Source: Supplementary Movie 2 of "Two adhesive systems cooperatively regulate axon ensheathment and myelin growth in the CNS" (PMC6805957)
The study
The authors use zebrafish and mice lacking adhesion molecules that link axons and myelin, alone or in combination, to test what these molecules do when oligodendrocytes form myelin in the central nervous system.

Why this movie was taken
To follow individual myelin sheaths over time in living, anaesthetised zebrafish larvae at 3 days post-fertilisation. Two genotypes are filmed: wild type and cntn1b-/-mag-/- double mutants, which lack contactin-1b (a paranodal adhesion molecule) and myelin-associated glycoprotein. The Tg(mbp:EGFP-CAAX) reporter labels oligodendrocyte and myelin membrane, shown in white on black. Each frame is a maximum intensity projection of a confocal z-stack (1 µm steps) of a detail of the anterior dorsal spinal cord, in lateral view with anterior left and dorsal up. Stacks were taken every 30 min for about 15–16 h; the printed clock reads 15:30 h in the last frame. Scale bar 5 µm. The movie opens with a title card; the genotypes seem to be shown one after the other, each labelled, but this order is not certain.

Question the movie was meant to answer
How do the length and appearance of individual myelin sheaths behave over these hours in each genotype, and do the genotypes differ?

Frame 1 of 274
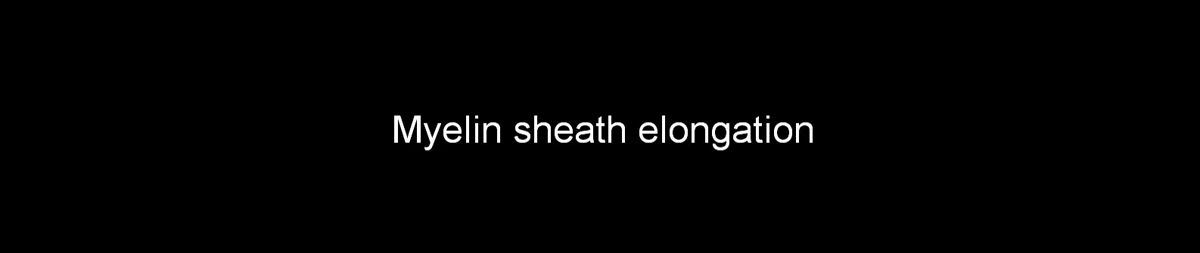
Oligodendrocytes in the larval zebrafish spinal cord myelinate axons by extending processes that contact an axon, wrap it, and then spread along it as a sheath. From other work, a sheath grows in two directions: the inner tongue advances around the axon beneath earlier wraps, while the lateral edges, filled with cytoplasm, slide along the axon and later settle into paranodal loops beside the nodes of Ranvier. At 3 days post-fertilisation many dorsal cord sheaths are young, so 15 hours should be long enough to see them lengthen, stall or retract.

Growth along the axon requires the membrane to adhere yet still advance. Contactin-1b, on the axon, belongs to the complex that anchors paranodal loops; MAG, on the innermost myelin membrane, binds axonal partners across the periaxonal space. The double mutants test whether sheaths lacking both still elongate and stay properly seated on their axons. mbp:EGFP-CAAX marks oligodendrocyte and myelin membrane, so axons are unlabelled and their position must be inferred.

No tissue is visible yet: the title card, "Myelin sheath elongation", names the process to be followed but says nothing about either genotype's starting state.

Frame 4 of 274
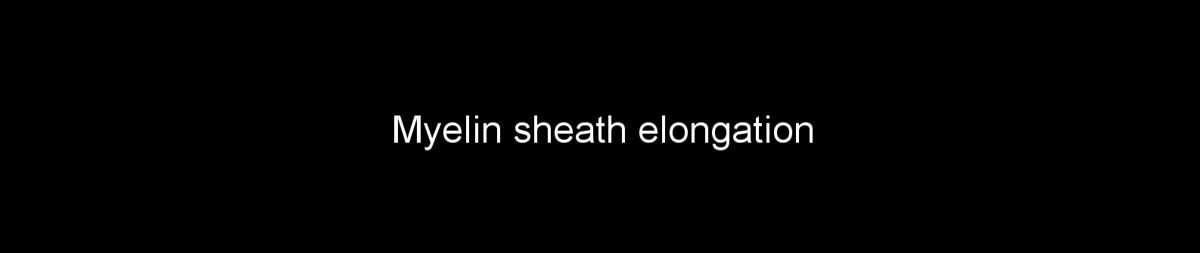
No myelin has come into view yet: the title card is unchanged, so neither genotype's sheaths can be judged, and no biological time has passed since the last note.

When tissue appears, the useful landmarks will be the sheath ends. If both ends of a sheath move apart along the axon, the oligodendrocyte is adding membrane and pushing its lateral edges forward. If one end moves while the other stays put, that end has probably met a neighbouring sheath or another barrier. If both ends draw together, the sheath is retracting, which in other zebrafish studies happens mostly within the first hours after a sheath forms. A whole sheath shifting without changing length would more likely be larval growth or drift than elongation.

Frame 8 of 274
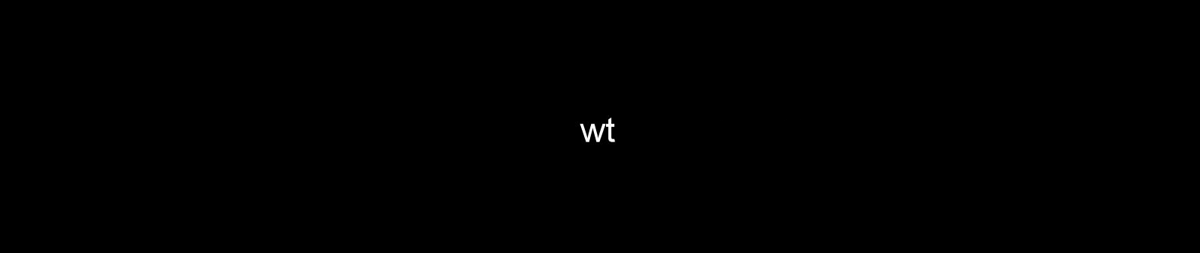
Wild-type larvae come first: the card now reads "wt", but no cord tissue is visible yet, so nothing can be said about sheath behaviour. The order matters because these oligodendrocytes, with contactin-1b and MAG both intact, set the baseline for the double mutants.

In wild type, axon–myelin adhesion should let a sheath do two things at once: spread along its axon and stay confined to it. From other work on zebrafish cord, young sheaths lengthen fastest in their first days and then slow, and neighbours on the same axon can limit each other's growth. If that holds here, the sheaths should keep a fairly even calibre while their ends advance, and some ends should stop where they approach another sheath. Ends that stall in open space would need a different explanation, such as a sheath that has already matured.

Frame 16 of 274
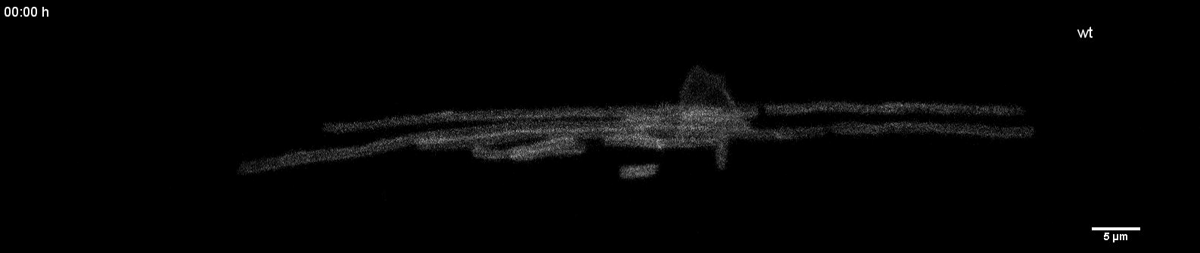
A wild-type oligodendrocyte has already ensheathed several axons when the clock starts at 00:00 h, so this is the baseline for growth rather than first contact. Its probable cell body sits just dorsal to the bundle, with a faint outline around a darker interior, as expected for a membrane-targeted reporter. Sheaths run along the anterior–posterior axis on both sides of it, and a short process drops ventrally, perhaps toward another axon.

Sheath lengths are very uneven: a segment of roughly 4 µm, joined to the bundle by a very faint process, and another of about 11 µm lie ventrally, whereas others extend for tens of micrometres. In other zebrafish larvae newly formed sheaths average about 4 µm (PMC6912162), so the shortest may simply be young, or it may be slow-growing; a single time point cannot separate these. The long sheaths hold a fairly even calibre and look closely confined to their presumed axons. Overlap in the projection hides where some sheaths begin near the cell body, so the free outer ends and the short tethered segment are the most reliable gauges of elongation.

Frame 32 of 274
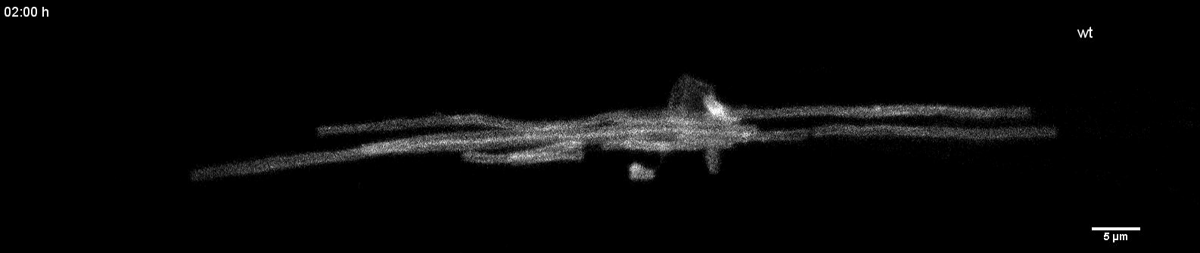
The wild-type oligodendrocyte is extending some sheaths while withdrawing another, so each sheath follows its own course. The long ventral sheath pushes its anterior end about 5 µm along the presumed axon in 2 h, covering more ground by the last half hour than in the first. A second sheath running beside it advances at least as far, 5–6 µm, which shows as a step where the two overlap. The lower posterior sheath lengthens from roughly 21 to 25 µm, its two ends moving apart, which bodily drift cannot explain. The upper sheaths' outer ends barely move. Sheath calibre stays even, so the added membrane probably spreads along the axon rather than piling up at the tip.

The short ventral segment shrinks from about 4 to 2.6–3 µm and becomes stubbier, mostly after 01:00 h, as expected of early retraction, while the fine process that links it to the bundle becomes easier to see.

Reporter-rich membrane gathers at the posterior base of the cell body from 01:30 h. This could be recovered membrane or a folded process; its origin is not visible.

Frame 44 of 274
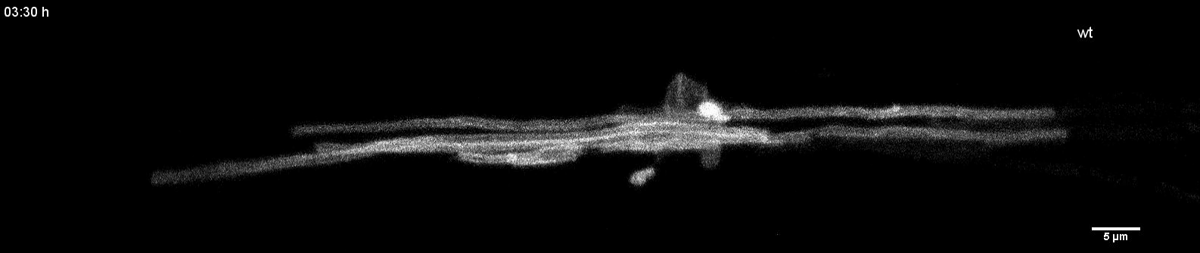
The wild-type oligodendrocyte is now elongating most of its long sheaths at once, with outer ends advancing in opposite directions while the cell body shifts under 1 µm, so this is real growth. The long ventral sheath gains about 4 µm anteriorly in 1.5 h, but after roughly 2 µm in the first half hour it slows to about 1 µm per half hour, ending its earlier acceleration. The sheath beside it advances more steadily, by nearly 5 µm. The upper sheaths, nearly static before, each extend 2–3 µm, so they were pausing rather than finished.

The shorter ventral sheath stays near 12–13 µm, and the retracting segment holds at about 3 µm, tilting on its tether. One cell is therefore sustaining growing and stalled sheaths together, which points to local control, probably by each axon or its neighbours.

A second set of membranes is emerging posteriorly: very faint sheaths lie beyond the posterior ends and, as a fan, just ventral to the posterior sheaths. The fan's signal rises about fivefold while the first cell's sheaths rise by less than a quarter, so this is probably a younger oligodendrocyte switching on the reporter or adding membrane. If it shares axons with the first cell, it could soon limit growth there.

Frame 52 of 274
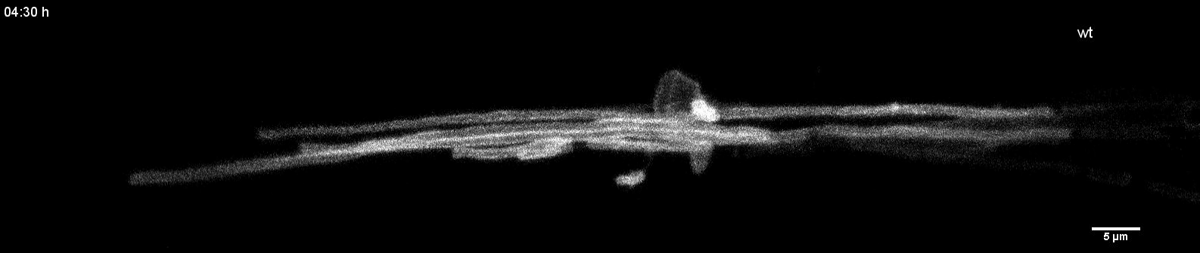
Growth in this wild-type cell is now strongest at the anterior ends and has paused at the posterior ones. The upper sheath leads, adding about 2 µm in the first half hour while the cell body holds still. The long ventral sheath gains under 1 µm, and the sheath beside it does not advance. In the second half hour all three ends move forward by 1.6–1.8 µm, but the cell body and tethered segment shift the same way by about 1–1.5 µm, so most of that is tissue movement and true extension is slow.

Both main posterior ends stall where fainter sheaths appear to begin just beyond them. Blocking by neighbours on the same axons would fit, though the projection cannot show that they share axons.

The short ventral sheath keeps its length, but reporter becomes concentrated in its posterior 5–6 µm, with a stepped edge that persists. This may be extra membrane layers or an overlapping sheath. The tethered segment survives at about 3 µm, so its retraction is not progressing.

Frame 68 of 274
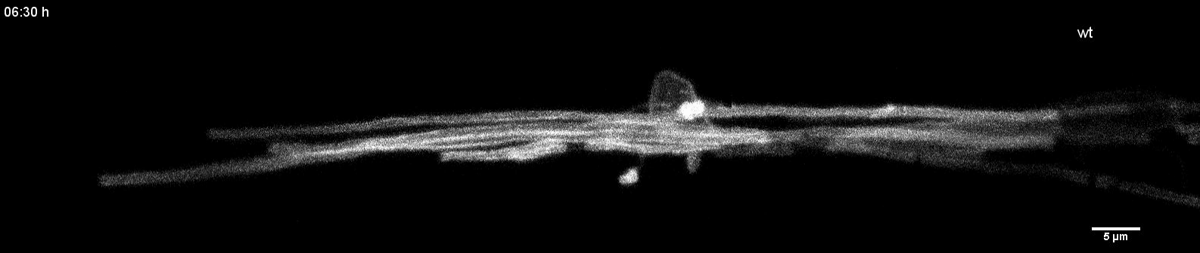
The wild-type oligodendrocyte resumes clear anterior extension while a second oligodendrocyte fills in behind it. The upper sheath gains about 5 µm in 2 h, moving farther each half hour. The long ventral sheath adds about 3 µm in two bursts separated by near-standstills, and the sheath beside it adds a similar amount. The cell body shifts under 1 µm, so tissue movement explains little of this, and the separate timing again suggests local regulation.

Posterior ends do not advance: one holds and the other withdraws by roughly 1.5 µm. The large, oval outline beyond them is probably the second cell's body, and its fan of sheaths brightens about 2.5-fold against little change in the first cell.

On a more ventral presumed axon, a short sheath lies in single file between two longer ones. It shrinks from nearly 5 to about 2 µm, its posterior end drawing in, while the sheath behind advances about 3 µm into the vacated space. The gap between them never closes, so the neighbour may be pushing it out or following its withdrawal.

The tethered segment shrinks slightly and rounds up after 05:30 h. The reporter-rich mass slides anteriorly beneath the cell body and so is not fixed there.

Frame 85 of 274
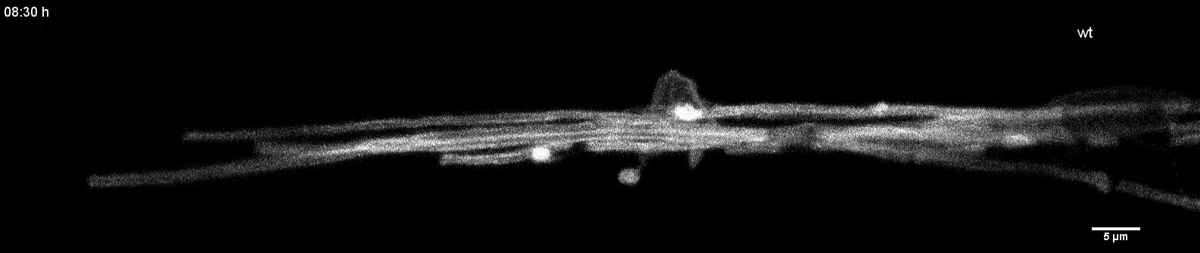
The wild-type oligodendrocyte still extends its anterior sheaths, but more slowly, while the short ventral sheath has begun to withdraw from one end. Measured against the cell body, the upper sheath advances fairly steadily, gaining about 2.5–3 µm in 2 h. The long ventral sheath and its neighbour gain only about 1.5 µm. The brief retreat at 07:30 h involves the cell body too, so it is tissue movement.

The short sheath's reporter-rich posterior part condenses from 07:00 h and forms a compact ball by 07:30 h, which persists, leaving only faint membrane beyond it. Its anterior end stays put. Local membrane collapse or withdrawal would fit, perhaps of a second, overlapping sheath, making the earlier concentration a likely prelude rather than added wraps.

The main posterior ends remain stalled, and a bright patch appears in one posterior sheath from 08:00 h. More ventrally, the short sheath caught between two longer ones stops being a separate unit: by 07:00 h the gap on its anterior side closes, leaving a swollen sheath end where it lay. It may have collapsed there or been overlapped. A single gap of under 1 µm now separates the two remaining sheaths, a possible future node, though no nodal marker confirms it.

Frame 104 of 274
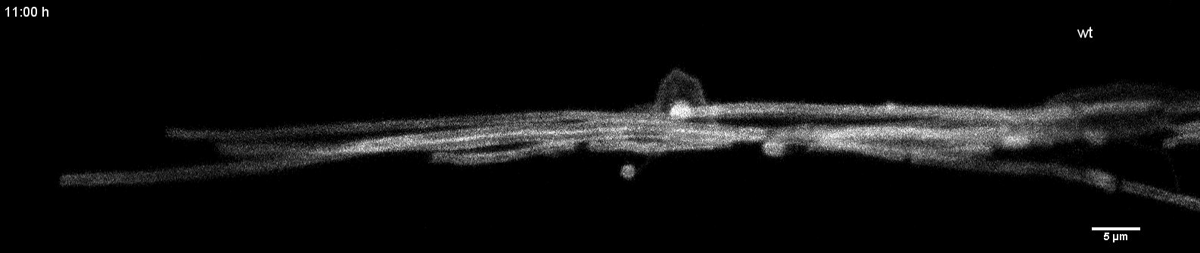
The wild-type oligodendrocyte keeps extending anteriorly, but the lead has passed to the sheath beside the long ventral one. It advances about 4 µm in 2.5 h, much of it from 09:00 to 10:30 h, against about 3 µm for the long ventral sheath and 2 µm for the upper one. The tethered segment and short ventral sheath also move anteriorly by 0.5–1 µm in the last half hour, so tissue movement accounts for part of the final advance.

The ball on the short ventral sheath dims from 09:30 h and is no longer distinct by 10:30–11:00 h, leaving thinner membrane continuous across that site. In another wild-type cell filmed in this study a retracting sheath also rounds into balls that fade, so elimination of a short overlapping sheath would fit; redistribution or local uptake of excess membrane remain possible.

A ventral process near the cell body disappears by 09:30 h, while a rounded swelling forms farther posteriorly by 10:00 h and persists. The tethered segment shrinks to about 1.5–2 µm. The cell is therefore still remodelling locally, while the narrow gap between the facing posterior sheaths persists.

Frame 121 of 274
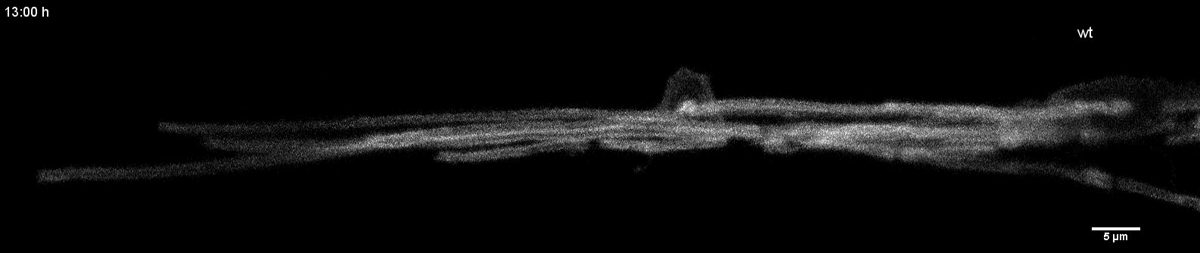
The wild-type oligodendrocyte eliminates its tethered segment while still lengthening its established sheaths, so failure of one contact does not halt growth elsewhere. The rounded end stays about 1.5 µm wide until 11:30 h, breaks down and dims by 12:00 h, and is almost gone by 13:00 h, leaving a trace of tether. It fades in place rather than being reeled in, so membrane probably drains back through the tether or an unlabelled phagocyte removes it. Signal also falls generally, but far less than here.

Relative to the cell body, the long ventral sheath gains about 3 µm anteriorly, mostly in two bursts ending at 12:00 and 13:00 h, retaking the lead; its neighbour adds about 2 µm and the upper sheath 1–1.5 µm. The short ventral sheath stays stalled.

The ventral swelling flattens and the mass beneath the cell body shrinks, suggesting excess membrane is being redistributed or degraded. Posteriorly, one membrane end overlapping the neighbouring cell appears to withdraw about 3 µm by 12:00 h, then holds.

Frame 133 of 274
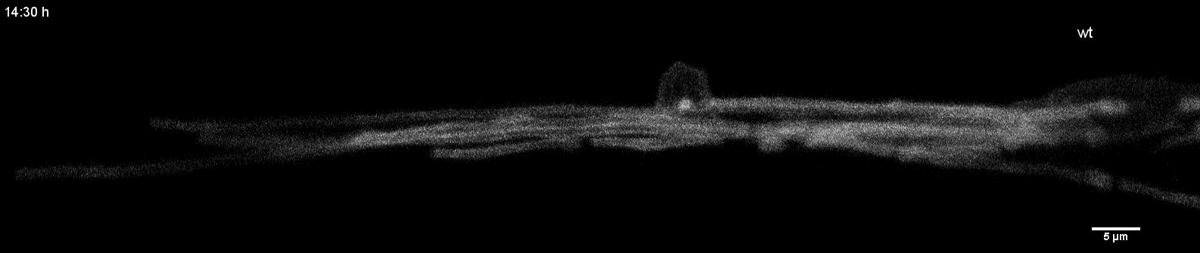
The wild-type oligodendrocyte now confines growth mainly to one sheath: the long ventral sheath gains about 1.7 µm anteriorly relative to the cell body, roughly 1 µm in the first half hour, less in the second and almost none in the third. The upper sheath adds at most about 0.3 µm, while the sheath beside the long one and the short ventral sheath show no net extension once tissue movement is subtracted. The whole cell is probably slowing towards a stable pattern, although earlier pauses were followed by growth.

The tethered segment's last trace fades by 14:00 h, completing its elimination. The reporter-rich membrane beneath the cell body condenses from an elongated patch to a round spot about 1.4 µm across, now more separate from the posterior sheath, as an internalised vesicle cluster or a folded process might look. The posterior ventral swelling stands out again, so its flattening was not lasting clearance. The gap between facing posterior sheaths persists.

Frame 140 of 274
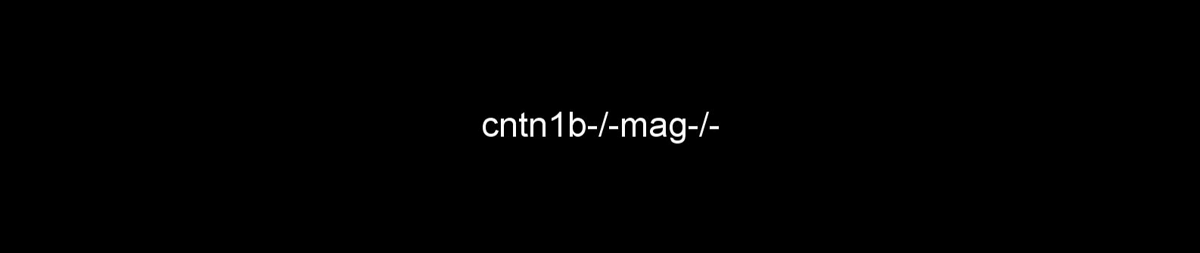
The double mutants come next: the card reads "cntn1b-/-mag-/-" and no myelin is visible, so nothing can yet be said about how their sheaths behave. The wild-type oligodendrocyte, last seen at 14:30 h, sets the comparison: most of its long sheaths extended anteriorly in bursts and slowed late, posterior ends stalled near neighbours, and one short segment was eliminated.

Losing contactin-1b should weaken the axonal side of paranodal attachment, and losing MAG should weaken contact across the periaxonal space. If these adhesions help convert added membrane into forward spread, mutant sheaths should elongate less or retract more. If they mainly restrain the edges, ends could instead advance further or overrun neighbours. Normal growth would suggest that other adhesion molecules compensate. With one cell per genotype, starting sheath age could also produce a difference.

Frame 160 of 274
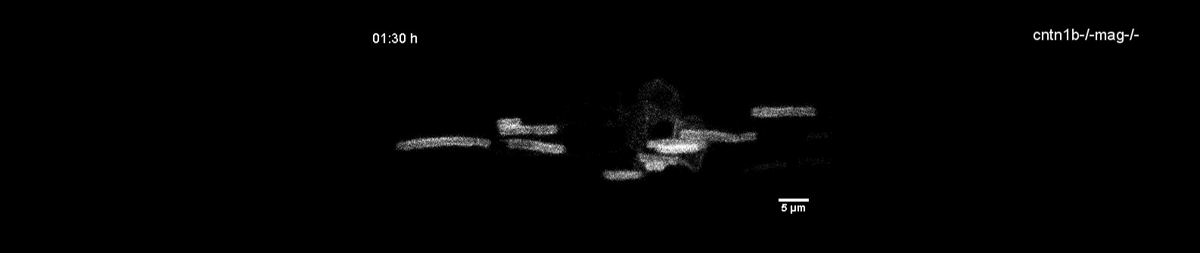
The double-mutant oligodendrocyte has formed sheaths and can still lengthen them, so losing contactin-1b and MAG abolishes neither ensheathment nor early spreading. The most reporter-rich sheath, beneath the probable cell body, gains about 2 µm in 1.5 h, mainly anteriorly and more slowly by the end. Its leading part is dimmer than its core, as a thinner edge or a second, overlapping sheath would look. The far anterior and dorsal posterior sheaths gain roughly 1 µm each, while the cell body barely moves.

Extension is not always retained. One anterior sheath pushes its front forward about 2 µm by 00:30 h, then yields part of that as its posterior end draws in, leaving its length near 10 µm. Weak edge anchoring would fit, but wild-type edges also fluctuated. The ventral sheath stays near 6 µm.

Most sheaths here are about 6–15 µm, shorter than the long wild-type ones, although age could explain that. A stepped anterior pair and broad membrane below the cell body may be overlapping or misplaced myelin, or projection overlap.

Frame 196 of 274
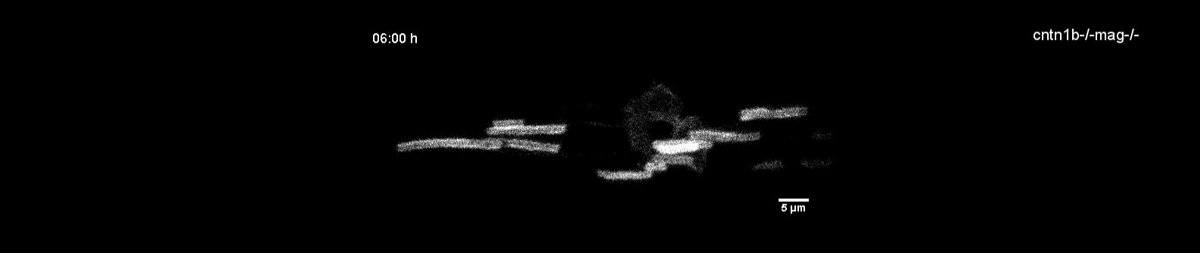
The double-mutant oligodendrocyte keeps lengthening some sheaths, but slowly: the best performer gains about 3 µm in 4.5 h, well below the fastest early wild-type sheath. That one, the longer of the stepped anterior pair, grows from roughly 9.5 to 12.5 µm as both ends move outward, mainly after 03:30 h. Its shorter partner now lies alongside it within its span, so overlapping myelin remains possible, though neighbouring axons could give the same projection.

The far anterior sheath pushes its posterior end about 2 µm toward the next sheath, then stalls from about 03:30 h with almost no gap left, so neighbours can probably still limit spread. The ventral sheath gains about 2.5 µm and reaches the membrane below the cell body, making a staircase that could reflect overlap.

The dorsal posterior sheath moves anteriorly about 1.7 µm without lengthening while the cell body stays put; one edge advancing as the other withdraws would fit weak anchoring. By 06:00 h the reporter-rich core occupies its sheath's anterior end without net elongation, suggesting layers or overlapping sheaths sliding.

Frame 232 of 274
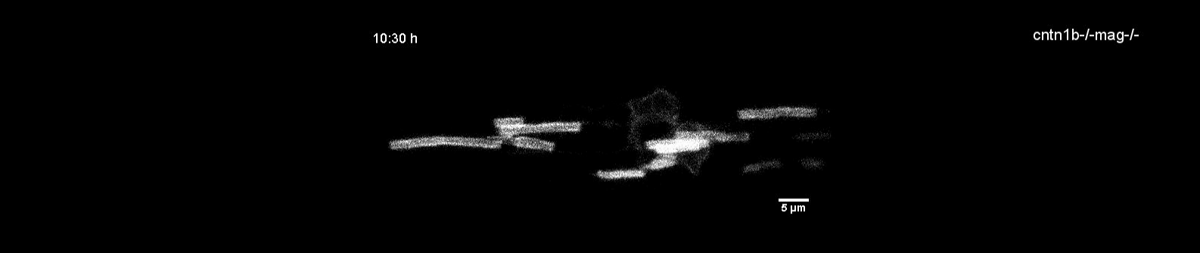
The double-mutant oligodendrocyte both slowly lengthens some sheaths and repositions others, so gains at one end are often partly offset at the other. In 4.5 h the longer stepped sheath pushes its posterior end about 2.5 µm, but its anterior end draws in by about 1 µm. The sheath just dorsal to the reporter-rich core shifts anteriorly by 1.5–2 µm with little length change, while the cell body stays put. Unstable edge attachment would fit, though axons and paranodes are unlabelled.

Net growth is still possible: the far anterior sheath gains about 1 µm, and the dorsal posterior sheath 2–2.5 µm, almost all posteriorly between 07:30 and 09:00 h. In contrast, the short anterior sheath shrinks from roughly 9 to 7.5 µm, reopening its narrow gap. From 08:30 h membrane reaches ventrally from the stepped pair toward this gap and stays, a bridge between two presumed axons that could be misplaced myelin, a process, or overlap in depth.

Below the cell body, the broad membrane withdraws its posterior end by 2–3 µm, mostly between 08:00 and 09:30 h, leaving a faint process. The core brightens along more of its sheath, as added layers or sliding overlap could produce.

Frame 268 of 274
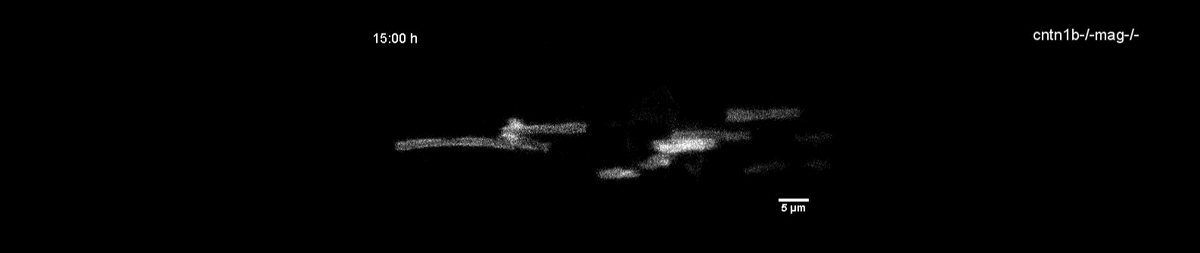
The double-mutant oligodendrocyte still repositions its sheaths without clear net elongation, and some now shorten. The dorsal posterior sheath resumes sliding anteriorly, by 2–2.5 µm from about 12:00 h onward, its posterior end withdrawing slightly more than its anterior end advances. The reporter-rich core instead moves nearly 1 µm posteriorly at near-constant length while the cell body stays put. Opposite movements cannot be whole-tissue drift; weak edge anchoring would fit, although young wild-type sheaths also fluctuated.

The shorter stepped sheath holds near 5 µm, then draws in to a rounded patch of 2–3 µm, mostly after 14:00 h, resembling the wild-type segment before its elimination; its loss is not shown. The membrane bridging from the stepped pair down to the anterior neighbours brightens relative to the sheaths around it, just as those neighbours meet or overlap again and their gap closes. Myelin could be accumulating there off its axon, but the projection cannot exclude overlap in depth.

The ventral sheath withdraws its posterior end by nearly 1 µm by 12:30 h, then stabilises. Dimming includes the cell body, so it probably reflects bleaching or depth rather than myelin loss.

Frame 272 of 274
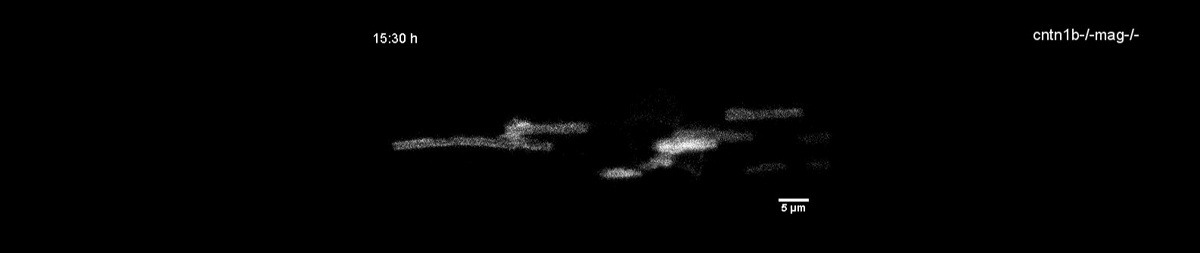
The double-mutant oligodendrocyte ends without a clear burst of elongation. The far anterior sheath's front advances about 0.5 µm in the last half hour. The reporter-rich core and ventral sheath shift posteriorly by a similar amount at nearly constant length, which is within earlier fluctuations. The rounded patch left by the shorter stepped sheath flattens into a broader, less distinct mass against its neighbour. Its membrane is therefore still present, so the resemblance to the eliminated wild-type segment does not become a demonstrated loss; spreading, merging or overlap could all look like this.

Across the movie, two leading wild-type sheaths each advanced their anterior ends by roughly 20 µm, while the best mutant sheaths lengthened by only 3–5 µm and others slid or shortened. This fits contactin-1b and MAG together helping added membrane become lasting forward spread. The movie cannot separate weak adhesion from starting age or crowding, or show whether overlapping membranes share an axon; one cell per genotype illustrates a difference without establishing it.

